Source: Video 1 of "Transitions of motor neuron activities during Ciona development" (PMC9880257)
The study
The authors follow calcium activity in one left-right pair of motor neurons, MN2L and MN2R, in the motor ganglion of the ascidian Ciona robusta (Ciona intestinalis type A), from the mid tailbud embryo to late tail absorption. They also record tail movements and stimulate each neuron with light.

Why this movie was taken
It is the basic long-term recording of both neurons. Embryos were electroporated with the calcium sensor GCaMP6s under the VAChT promoter (green, brighter when calcium rises) and fixed to a glass-based dish by the dorsal side, so that left and right neurons can be seen together while development and tail movement continue. No stimulus is described. Wide-field fluorescence, 3CCD camera, 20°C. Single panel with intensity bar; scale bar 100 µm. Date, clock and frame number are printed; the dates differ between the first and last frames (14 June and 24 July 2021), so the movie joins separate recordings. The frame interval for this movie is not stated, and which spot is left or right is not labelled.

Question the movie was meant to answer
When does calcium rise in each of the two neurons, and how does the timing in one relate to the other at different stages?

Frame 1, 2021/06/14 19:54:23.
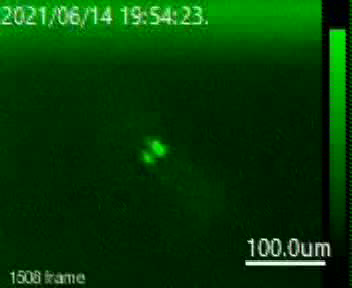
The two bright spots are most likely the somata of MN2L and MN2R, one left-right pair of motor neurons in the Ciona motor ganglion, lying about 18 µm apart across the midline. VAChT loads acetylcholine into synaptic vesicles, so its promoter directs GCaMP6s to cholinergic neurons. In ascidian larvae, motor neurons on each side release acetylcholine onto that side's tail muscle, and swimming needs the two sides to alternate. When such a neuron depolarises, calcium enters largely through voltage-gated channels and the sensor brightens. GCaMP6s decays slowly, so it reports bursts or prolonged depolarisation better than single spikes. With no stimulus described, the recording asks when each neuron becomes active by itself, and whether the pair fires together, in alternation or independently as the circuit matures.

Both neurons already carry enough sensor to be seen, and one is larger and brighter than its partner. That neuron may have higher calcium now, but electroporation delivers the plasmid unevenly, and a difference in depth or focus would also make the two unequal. A single frame therefore cannot show which neuron, if either, is active; that takes each cell's change from its own baseline. Nothing in this frame establishes the stage or tail movement.

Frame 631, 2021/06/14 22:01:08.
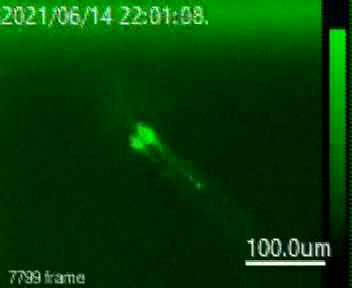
The pair is wiring up to the tail while each neuron fires spontaneous calcium transients largely on its own. The first neuron brightens alone at 20:19:44, the partner alone at about 20:23–20:27 and again at 20:36–20:38, and the first neuron again at 20:57:45, each returning toward baseline afterwards. Near 21:05–21:08 the partner is again the stronger, with a smaller rise in the first neuron that could be real or spill-over light. Uneven plasmid cannot explain rises that swap between cells, and the brief single-cell changes argue against a roll of the embryo, so each cell is probably driven by its own excitability. With samples nearly two minutes apart this is separate activity, not proven alternation. Both resting levels also climb over the two hours, probably because sensor accumulates, though resting calcium may rise too.

Calcium also reveals the growing axons. The first neuron's axon is lit for about 45 µm at 20:57, and by 22:01 its thin process ends in a bright spot 90–95 µm from the soma, an apparent advance of about 45 µm per hour. The tip is bright at 21:50 as well and keeps moving outward, which suits a growth cone better than a fixed varicosity. A shorter parallel strand, lit to about 40–45 µm at 21:43, is probably the partner's axon. A dim axon may still grow before GCaMP6s reveals it.

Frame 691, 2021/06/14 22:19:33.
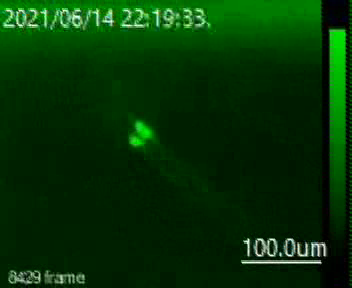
The two motor neurons fire separate spontaneous calcium transients minutes apart, each lighting its own soma and axon. At 22:02:57 the partner's soma and roughly 55 µm of its axon brighten strongly while the first neuron's axon stays dim, and by 22:04:45 the partner has dimmed. The first neuron's axon is bright to its tip at 22:06:34, then the partner's is again the clearer at 22:08:23. Both axons are almost dark by 22:19:33, probably a shared lull. This exchange between cells argues against embryo roll and favours depolarisation with calcium entry along the whole neuron, probably from each cell's own excitability. The frames are too sparse to prove strict alternation, and minutes are far slower than a larval swimming rhythm.

The strand from the partner is now confirmed as its axon, reaching about 60 µm while the first neuron's reaches about 95 µm. An axon's length can be read only when calcium fills it to the tip, and over these few minutes neither tip clearly advances far.

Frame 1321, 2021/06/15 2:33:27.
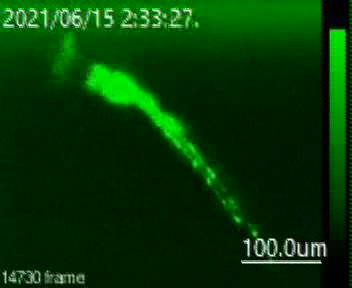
The pair passes from separate transients to shared bursts. The partner's axon lights alone at 22:23 and again at 22:34–22:37, and the first neuron's alone at 23:03. At 23:21 and 23:28 both axons are lit together for the first time. Only one is clearly lit at 23:46, but at 0:48:16, 1:31–1:35 and 2:33:27 somata and both axons flare far above their usual level. These strong bursts come 45–60 minutes apart. The 0:48 and 2:33 bursts each occupy one sample and are gone in the next, under four minutes later, so the surges are calcium and not sensor build-up. Common drive or growing coupling could pull the pair together, but saturation and GCaMP6s's slow decay could still hide left–right alternation inside a burst.

The axons lengthen and mature meanwhile. The partner's tip moves from about 75 µm at 22:23 to about 130 µm at 23:24, and the first neuron's from about 160 to 175 µm between 23:03 and 23:21, roughly 50 µm per hour. By the strong bursts both are beaded beyond 200 µm; the beads are probably varicosities where acetylcholine will be released. A patch some 65 µm behind the somata brightens by itself at 1:46 and 2:18, possibly a larger motor terminal or another cholinergic cell. From 0:26 the somata look staggered head to tail, probably through body bending or roll. At 2:33 the dim signal toward the head is displaced by roughly 15 µm and blurred, so the body probably moved during the burst.

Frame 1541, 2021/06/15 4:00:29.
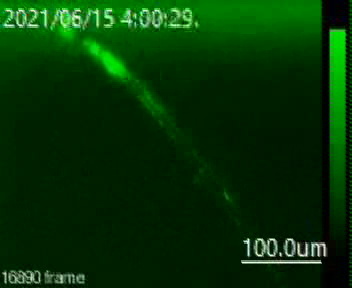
The motor neurons now burst together at a rising rate. Quiet after 2:33 lasts until 2:51:35, and further shared bursts follow at 2:58, 3:06–3:09, 3:16 and 3:31–3:42. The largest event of this recording comes at 3:49–3:53 and has faded by 4:00. Both beaded strands are lit in these events wherever they can be resolved. Samples near 2:55, 3:13, 3:20, 3:27 and 3:46 fall back toward rest, so the gaps shrink from about 18 minutes to 7–15. Unlike the separate transients near 22:00, shared peaks and lulls suggest growing coupling or common drive, as when an immature motor circuit becomes more excitable, but samples 3.6 minutes apart cannot exclude rapid left–right alternation within a burst.

The body moves with this activity. The head-end signal is displaced at 2:51 and 3:06 and is back near its place at 2:55 and 3:09, and from 3:24 the body straightens, blurs and partly bends back between samples. That timing fits motor output reaching tail muscle, although the contraction itself and its side are too fast to see.

At 3:02 the patch about 65 µm behind the somata brightens while the distal axons remain dim, as at 1:46 and 2:18. A recurring fixed site suits local terminal calcium or another cholinergic cell better than a chance change of focus.

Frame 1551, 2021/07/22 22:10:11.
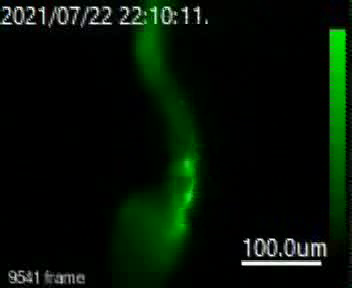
The movie now moves to a different recording made weeks later, so this is probably another animal, and the change from the last frame is not a change in the earlier pair. Here the nerve cord's VAChT-driven cells lie along one edge of the body where the broad trunk narrows into the tail, which fits the motor ganglion and the front of the tail nerve cord. The animal is probably turned partly onto its side, because that signal follows the edge and the tail curves.

Two bright spots about 40 µm apart are joined by a thin bright line, probably an axon. They may be the two motor neurons seen obliquely, or one soma and a large terminal; more signal leads toward the trunk. The dim glow of trunk and tail is probably autofluorescence or out-of-focus light. The tail still extends beyond the field, so late absorption is unlikely. One frame cannot show whether either neuron is active, so the shared events seen earlier cannot be extended to this animal.

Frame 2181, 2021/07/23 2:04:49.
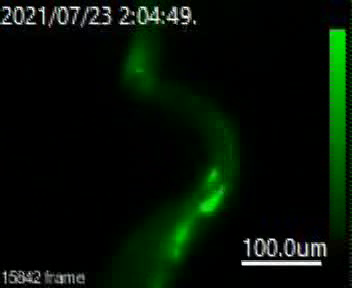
The motor ganglion region elongates with the embryo while its cholinergic cells move from weak, partial activity to a strong shared event. At 22:13 the smaller tailward spot flares with the larger one, and it is still bright at 22:16 after the ganglion has dimmed. Weaker shared rises follow at 23:40, 0:00, 0:24, 0:47 and 1:01. From 1:44 the signal builds over successive samples, peaks at 1:51:25 with both spots and the trunkward group saturated into one band, and is back at rest by 1:58. A build-up over several minutes suggests recruitment of more cells or repeated bursts, probably through coupling or common drive.

Over these four hours the trunk becomes more tapered and the tail bend steepens steadily; this is too slow to be swimming and probably reflects growth of an animal held in place. A thin neck now separates the motor ganglion signal from a trunkward group, and their spacing grows from about 40 to 55 µm. That group probably includes cholinergic neurons toward the brain.

A thin axon leaves the larger spot at 22:50 and follows the tail's outer edge past the smaller tailward spot, which lies deeper. This weakens the two-soma reading: the larger spot may contain one or both somata in side view, and the smaller may be a motor terminal on tail muscle or a cholinergic neuron of the nerve cord, of which Ciona larvae have bilateral pairs [PMC7596717]. Left–right timing remains unresolved.

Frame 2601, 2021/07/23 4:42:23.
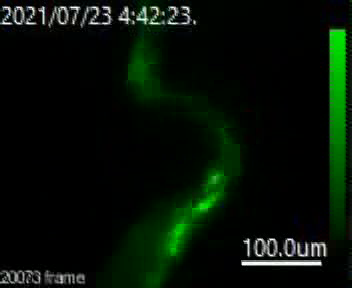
The motor ganglion fires repeated shared calcium events separated by rest. Moderate rises at 2:41 and 2:51 lead to a full event at 3:01:49, and another moderate rise at 3:21 is followed by full events at 3:48:44 and 4:08:51. In each full event both spots saturate and merge, the trunkward group brightens with them, and the axon along the tail's outer edge lights up. At 3:48 bright points, possibly varicosities, appear as far as about 250 µm down the tail. Every full event is gone by the next sample, a little over three minutes later. At 4:15 the ganglion and a stretch of axon rise weakly again from rest, so this is a separate small activation, and all are quiet from 4:18 to 4:42. The unchanged bend and modest trunk glow argue against tilt or brighter illumination and favour calcium entry through whole cells.

Unlike the June pair, cells toward the head now take part in every full event. A common drive, or spread through synapses or gap junctions, is possible. The cells are not locked together, however: at 3:58:48 the most trunkward cell of the group brightens by itself while the two spots stay at rest. The smaller spot could still be a soma or a terminal. Saturation and the gaps between samples hide which cell begins an event and whether left and right are synchronous.

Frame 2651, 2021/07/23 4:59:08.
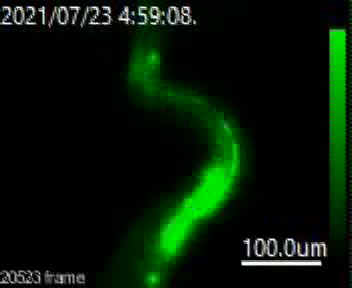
The motor ganglion stays near rest for at least 13 minutes, then its cholinergic cells enter another strong shared calcium event. Both spots and the trunkward group hold nearly steady in every sample from 4:42 to 4:55:47, but by 4:59:08 they saturate and merge, so the rise took less than about 3.5 minutes. The axon along the tail's outer edge lights again, with a bright point far down the tail, probably a varicosity. A spot about 40 µm further toward the trunk, barely visible at rest, also brightens; it is probably another cholinergic soma or process.

Repeating the pattern of 3:01, 3:48 and 4:08 strengthens the case for a recurrent network event, through common drive or coupling, over a chance coincidence. The last sampled full event came 50 minutes earlier, and the earlier ones 20 to 47 minutes apart, so the recurrence is irregular. The tail keeps the same bend, so no contraction is seen at this instant. Saturation again hides which cell led and whether left and right rose together.

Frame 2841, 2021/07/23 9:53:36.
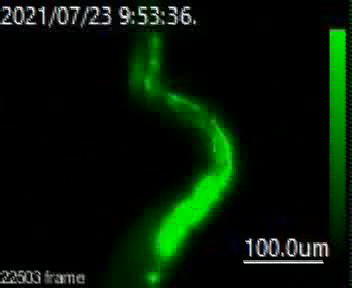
The motor ganglion now sustains a long shared burst, rests, and fires again. The event that began at 4:59 is still saturated at 5:02 and 5:05, then gone by 5:09, so it lasted at least 6.7 minutes or was a tight run of bursts; the earlier full events of this night left only one or two samples bright. The cells hold near rest from 5:09 to 5:36, and another full event lights the ganglion, trunkward group and axon at 5:39:21. The clock then jumps to 9:46, so what happened in those four hours is unrecorded.

At 9:46:27 the cells are at rest. By 9:47:15 the larger spot, the neck toward the trunkward group and the outer-edge axon are moderately bright and the smaller spot is raised too, and at 9:48:03 the smaller spot is nearly back while the larger is still high. This may be a weaker event or the decay of one that peaked within the preceding 48 seconds. After several minutes of rest all the cholinergic cells saturate together at 9:53:36.

Two thin strands now light side by side at the tail bend, probably left and right axons both high in calcium, and beaded axon reaches the field edge. Coactivity fits common drive or coupling; gap junctions do link motor neurons in the larval ganglion [PMC5140270]. Saturation still hides fast alternation. The tail shows no clear contraction.

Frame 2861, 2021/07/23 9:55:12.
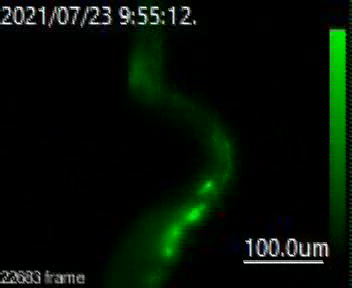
The motor ganglion leaves its shared burst quickly: within 48 s, by 9:54:24, the smaller tailward spot, distal axons and most trunkward cell are near their dim level. The cells have therefore largely stopped admitting calcium, and pumps and exchangers are probably clearing it. The earlier fades were sampled too coarsely to show this speed.

Recovery is uneven. At 9:54:24 the larger spot and the neck toward the trunkward group are still bright, and a short stretch of outer-edge axon shows one bright point, probably a varicosity. By 9:55:12 these too have dimmed and the groups separate again. Slower clearance in larger somata, or continued firing by some cells, could explain the lag. The same distribution at 9:48:03 is therefore compatible with a decaying event. The unchanged bend shows no sustained tail contraction, and left–right order remains unresolved.

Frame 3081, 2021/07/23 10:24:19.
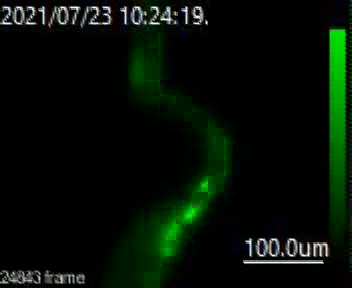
The motor ganglion alternates between weak, partial activation and full shared bursts. At 9:55:59 and more strongly at 9:56:47 the larger spot and neck rise again, with little change in the smaller spot; no full burst appears in the samples 48 seconds apart, so this looks like weak activity in its own right. The cells rest from 9:57 to 10:10. At 10:12:36 the larger spot, neck and outer-edge axon light moderately, and by 10:14:16 every cholinergic cell, the smaller spot and the axons are saturated; all are at rest at 10:16. The sequence then repeats: partial at 10:17:37, near-full with the smaller spot joined at 10:19:17, and rest from 10:21 to 10:24.

Twice, then, partial activation of the ganglion core comes about 100 seconds before a larger event. This suggests that excitation builds in a few cells and recruits the rest once strong enough, through synapses, gap junctions or a common input. Two neighbouring samples could instead be separate events, and 9:54 shows that a fading burst can look similar. The smaller spot joins only the larger events, as expected of a cell or terminal with a higher threshold. The tail bend is unchanged, and left–right timing stays unresolved.

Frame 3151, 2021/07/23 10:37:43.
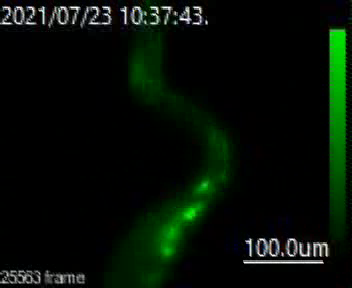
The motor ganglion fires a full shared burst at 10:26, then settles back to rest. Between 10:24 and 10:26 the larger spot, neck, trunkward group and smaller tailward spot saturate into one band, the far trunkward cell lights, and the axon brightens around the tail bend with beads beyond it. By 10:27:40 the larger spot, the neck and a bright point just past the ganglion, probably a varicosity, are still raised, while the smaller spot is nearly at baseline. By 10:29:20 the groups have separated, and every sample through 10:37 is near rest.

The activity at 10:27:40 is therefore the decay of a full event: calcium stays high longest in the larger spot and neck, as it did at 9:54. Slow clearance in larger somata, or continued firing by a few cells, could explain this. The burst comes about seven minutes after the one at 10:19, too few events to call a rhythm. The tail bend shows no clear contraction, and left–right order is still unresolved.

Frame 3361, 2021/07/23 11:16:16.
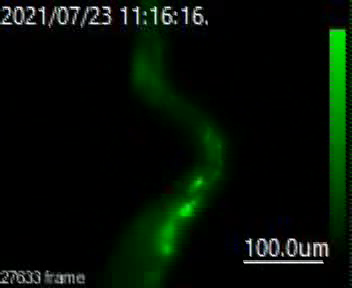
The motor ganglion fires three shared events within twelve minutes and then rests. At 10:44 the larger spot, the neck and the trunkward group brighten into one band, and the smaller tailward spot, far trunkward cell and outer-edge axon light too, though less than in the strongest bursts. The cells are near rest at 10:46. At 10:49:27 a much stronger event saturates the whole chain and lights beaded axons to the field edge; it is gone by 10:51. Another full event follows at 10:56:09 and is gone by 10:58. Every later sample through 11:16, taken about 100 seconds apart, stays near baseline, although an event shorter than that could fall between them.

The events come about five and seven minutes apart after nearly twenty minutes of rest, so bursts can cluster. Each returns fully to baseline before the next, which suggests that calcium is cleared and the cells recover excitability within a few minutes. The smaller spot and the far cell join each event, which fits a common drive or coupling. No tail contraction is evident, and merged, saturated signals still hide left–right order.

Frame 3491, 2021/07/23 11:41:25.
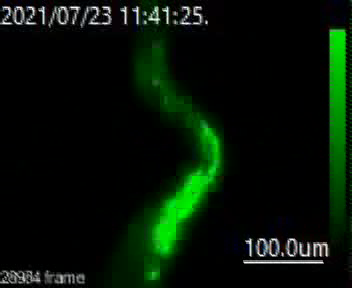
The motor ganglion fires a full shared event at 11:18, rests for about twenty minutes, then fires again. At 11:17:57 the larger spot, neck, trunkward group and smaller tailward spot saturate into one band, the far trunkward cell lights, and beaded axons shine to the field edge; all are at rest by 11:20. The spots then hold near baseline with no gradual climb. By 11:41 the same cells saturate together again, with the outer-edge axon bright around the tail bend and faint points, possibly varicosities, to roughly 250 µm.

During the rest, at 11:26, the most trunkward cell of the group brightens strongly by itself for a single sample, as it did at 3:58. It can therefore fire, or be excited, without recruiting the ganglion. Full events probably need wider excitation, through synapses, gap junctions or a common input, although a ramp under about 100 seconds would be missed. The two full events are about 23 minutes apart, much longer than the five to seven minutes between the last cluster, so there is no fixed period. The tail bend is unchanged. Saturation and coarse image blocks still hide left–right order.

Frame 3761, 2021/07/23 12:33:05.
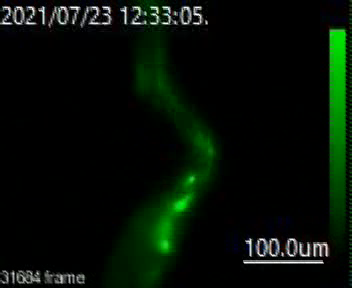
The motor ganglion recovers from each burst within a couple of minutes and fires twice more. It is at rest at 11:43–11:45, fires a full event at 11:46:26 only five minutes after the last one, and is at rest again by 11:48. For about forty minutes the cells then stay near baseline in samples roughly 100 seconds apart, apart from a slight rise near 12:13. At 12:29:43 the whole chain saturates once more, both strands light in the tail, and by 12:31 calcium has been cleared back to about the level seen before the burst. That stable baseline suggests the cells are neither overloaded with calcium nor losing much sensor signal.

Intervals between bursts thus range from five to more than forty minutes. A loose, clustered recurrence fits a network that must regain excitability, or an irregular outside drive, better than a pacemaker with a fixed period.

At 12:33 the trunkward end of the chain is slightly brighter and a thin thread of outer-edge axon remains visible at the tail bend. Since the cells were at rest at 12:31, the trunkward rise is more likely weak new activity than decay, though a small shift in focus could contribute. No contraction is evident, and left–right timing remains unresolved.

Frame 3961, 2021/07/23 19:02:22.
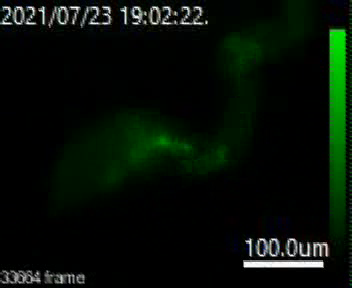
The cholinergic cells are mostly quiet from 17:54 to 19:02 but fire two brief shared events, at 18:42:54 and 18:59:07. In each, the brightest spot, its smaller tailward neighbour, a patch at the first tail bend and beads along the tail light together, while the front of the trunk does not change; both are gone by the next sample, about three minutes later. This is calcium entry through connected cells and their axons, not a change of illumination, and it shows that the network is still active after a clock jump of more than five hours.

The body now lies at a new angle with a sharply folded tail, so this is a new recording session of the same animal or another one, and its weaker resting signal cannot be compared directly with 12:33. The brightest spot sits where trunk meets tail, with a smaller one about 29 µm tailward and only diffuse signal trunkward. This resembles the earlier chain, but their identities as somata or terminals are uncertain. Between events the spots and body dim slowly together, which suits bleaching or a focus change. The folds hold still, so they are a fixed posture rather than swimming, and the tail still leaves the field, so absorption is not evident. Left–right timing remains unresolved.

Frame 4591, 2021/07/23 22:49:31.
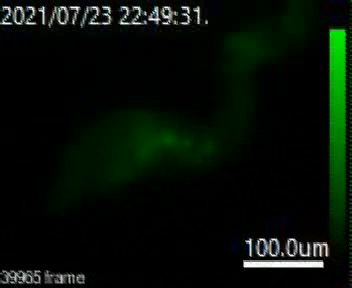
The motor ganglion stays near rest for almost four hours, while the body just behind it slowly changes shape. The larger spot and the smaller tailward spot remain steady, then fade and blur gradually, with no axon lighting up. That decline suits bleaching, sensor loss or cells drifting deeper better than a neuronal event. None of the samples, about three minutes apart, shows an event like those of 18:42 and 18:59, so activity has become rare, although each of those filled only one sample and an isolated one could be missed.

The smaller spot and a diffuse patch at the first tail bend move steadily closer to the larger spot; the patch's distance falls from about 75 to 50 µm. The tail base is therefore shortening, folding or turning out of the focal plane. Early tail absorption is possible, but the farther tail fold barely moves and the tail still leaves the field, so a slow local bend or twist is equally plausible. Left–right timing remains unresolved.

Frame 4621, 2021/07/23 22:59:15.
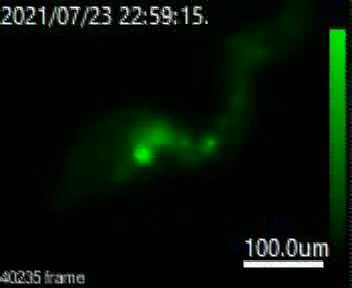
The cholinergic network fires again, so the long quiet stretch was rest rather than loss of function. From 22:49 to 22:56 its cells hold near baseline. By 22:59 a compact trunkward cell, previously lost in diffuse glow, becomes the brightest of all. About 25 µm tailward of it a broad soma-sized band brightens, centred some 15 µm trunkward of the spot seen at rest, so it may be that cell's soma or a close neighbour. The diffuse patch at the first tail bend sharpens into a bright point, and a faint strand, probably axon, lights along the tail beyond it. The front of the trunk does not brighten, which favours calcium entry into these cells over brighter illumination.

The rise took under about 3.3 minutes. The smaller spot, between the ganglion and the bend, rises much less. Unlike at 18:42 and 18:59, the trunkward cell is now strongly recruited. It is probably another cholinergic neuron sharing the drive, though it could be a motor neuron soma, since brightness at rest is a poor guide to identity. The bend point is possibly a varicosity or motor terminal. Sensor loss is now a weaker explanation for the earlier dimming. No clear contraction is seen, and left–right timing remains unresolved.

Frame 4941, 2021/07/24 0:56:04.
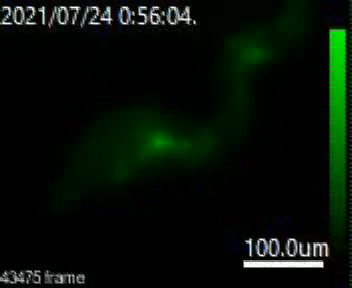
The two active cells recover very differently, and one site in the ganglion later becomes active by itself. The trunkward cell is back at baseline by 23:02:30, but the neighbouring ganglion soma keeps brightening until about 23:09, is still high at 23:15 and reaches rest only by 23:18. Meanwhile the tail-bend point and the axon fade over a few minutes, so the soma keeps its calcium after its axon has quietened. Slow clearance or release from internal stores could do this, as could weak depolarisation that does not drive the axon.

All cells then stay low until 0:26. From 0:30 the same ganglion site rises alone as a compact, soma-sized point, peaks near 0:36 and declines smoothly through 0:56, while the trunkward cell, the smaller spot and the tail-bend point hardly change. The smooth course over some 26 minutes of closely spaced samples argues for one prolonged calcium rise rather than a second event or a focus change, and the dark axon argues against strong spiking.

The trunkward cell's silence shows that these cells need not be active together; one motor neuron may be acting spontaneously. The tail folds barely change over two hours, so early absorption gains no support. Left and right are not identifiable here, so their timing remains unresolved.

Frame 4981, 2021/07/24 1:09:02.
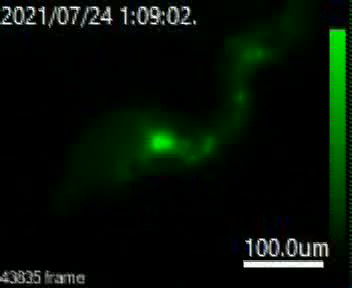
Two neighbouring cholinergic cells now activate together but recover very differently, repeating the pattern of 22:59. Between 0:56 and 0:59, the ganglion soma that was still partly raised and a compact, soma-sized cell about 25 µm trunkward brighten strongly, and points light at the first tail bend and further along the tail. The trunkward cell lies where the brightest cell of 22:59 was, so it is almost certainly the same one. By 1:02 it has largely returned toward baseline, while the ganglion soma stays saturated through 1:09. The bend point peaks by 1:02 and then fades partly, and the distal bead stays raised.

The tail signal outlasts the trunkward cell, so those points are probably varicosities or terminals of the ganglion soma's axon, making it a strong motor neuron candidate. Its prolonged calcium could reflect sustained depolarisation or repeated bursts between samples about three minutes apart, and slow clearance may add to it since the bend point falls first; sensor decay alone is unlikely, since its neighbour cleared quickly.

The second cell could be the motor neuron partner seen obliquely or another cholinergic neuron. Shared onset within this gap does not establish synchrony, and the tail shows no clear contraction.

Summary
Ciona motor neurons are excitable cholinergic cells: depolarisation admits calcium, and their axons carry activity toward tail muscle. In the June recording, two neurons about 18 µm apart fired separate transients minutes apart from 19:54 to 23:03 while their axons advanced along the tail at roughly 45–60 µm per hour. Both axons were lit together at 23:21–23:28, and strong shared bursts followed at 0:48, 1:31–1:35 and 2:33, then every 7–18 minutes to the largest at 3:49–3:53. The body shifted with several of these bursts.

The July recordings, probably of other animals, showed many full events across the ganglion and cells toward the head, including 1:51, 3:01, 3:48, 4:08, 4:59–5:05, 5:39, 9:53, 10:14, 10:26, 10:49, 10:56, 11:18, 11:41, 11:46 and 12:29 on 23 July. They came 5 to 50 minutes apart where recording was continuous, with weaker, partial events between; where sampling was finest, one largely faded within two minutes. In a later session with a new posture, brief events at 18:42 and 18:59 were followed by four quiet hours, an event at 22:59, one site rising alone at 0:30, and another shared event at 0:59. Tail contraction was not resolved directly, and tail absorption was not established.

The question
Partly. The June frames answer it best. Early on each neuron rises separately: the first alone at 20:19 and 20:57, the partner alone at 20:23–20:27 and 20:36–20:38, and again partner, first neuron, partner at 22:02:57, 22:06:34 and 22:08:23. Strict alternation is unproven. From 23:21, and strongly from 0:48, both axons are high together, and by 3:00–4:00 these shared bursts come more often. Separate activity therefore gives way to shared bursts, but whether the two sides are synchronous or alternate rapidly within a burst cannot be told, because GCaMP6s decays slowly, the signals saturate and sampling is sparse. In July, oblique views leave the pair's identities uncertain. The activity at 22:59–1:09 shows that neighbouring cells can differ, without establishing left–right timing or late-stage coordination.

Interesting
1. Cholinergic cells toward the head join July's full events, and twice (10:12–10:14, 10:17–10:19) partial activity of the ganglion core came before a larger event. Yet the most trunkward cell of the group also brightened alone at 3:58 and 11:26. This could mean a common drive or electrical coupling with a threshold; the larval connectome shows gap junctions among motor neurons [PMC5140270]. I am fairly sure of the shared activity, but not of its cause. Fast confocal imaging could find the leader, and gap-junction block, acetylcholine-receptor block or ablation of the leader could separate the mechanisms.

2. Neighbouring cells recover differently, and did so twice: after 22:59 and 0:59 the same trunkward cell fell within about three minutes, while a soma about 25 µm away stayed high for ten minutes or more, longer than the point at the tail bend. This could reflect sustained firing, slow calcium clearance or release from stores. I am fairly sure of the difference. Voltage imaging, or matched light-evoked calcium rises, could tell these apart.

3. A patch about 65 µm behind the somata brightens at 1:46, 2:18 and 3:02 while the distal axons stay dim, possibly local calcium at a motor terminal. I have modest confidence, since another cholinergic cell could explain it. Labelling synaptic vesicles and acetylcholine receptors with a calcium-insensitive red reference could test this.

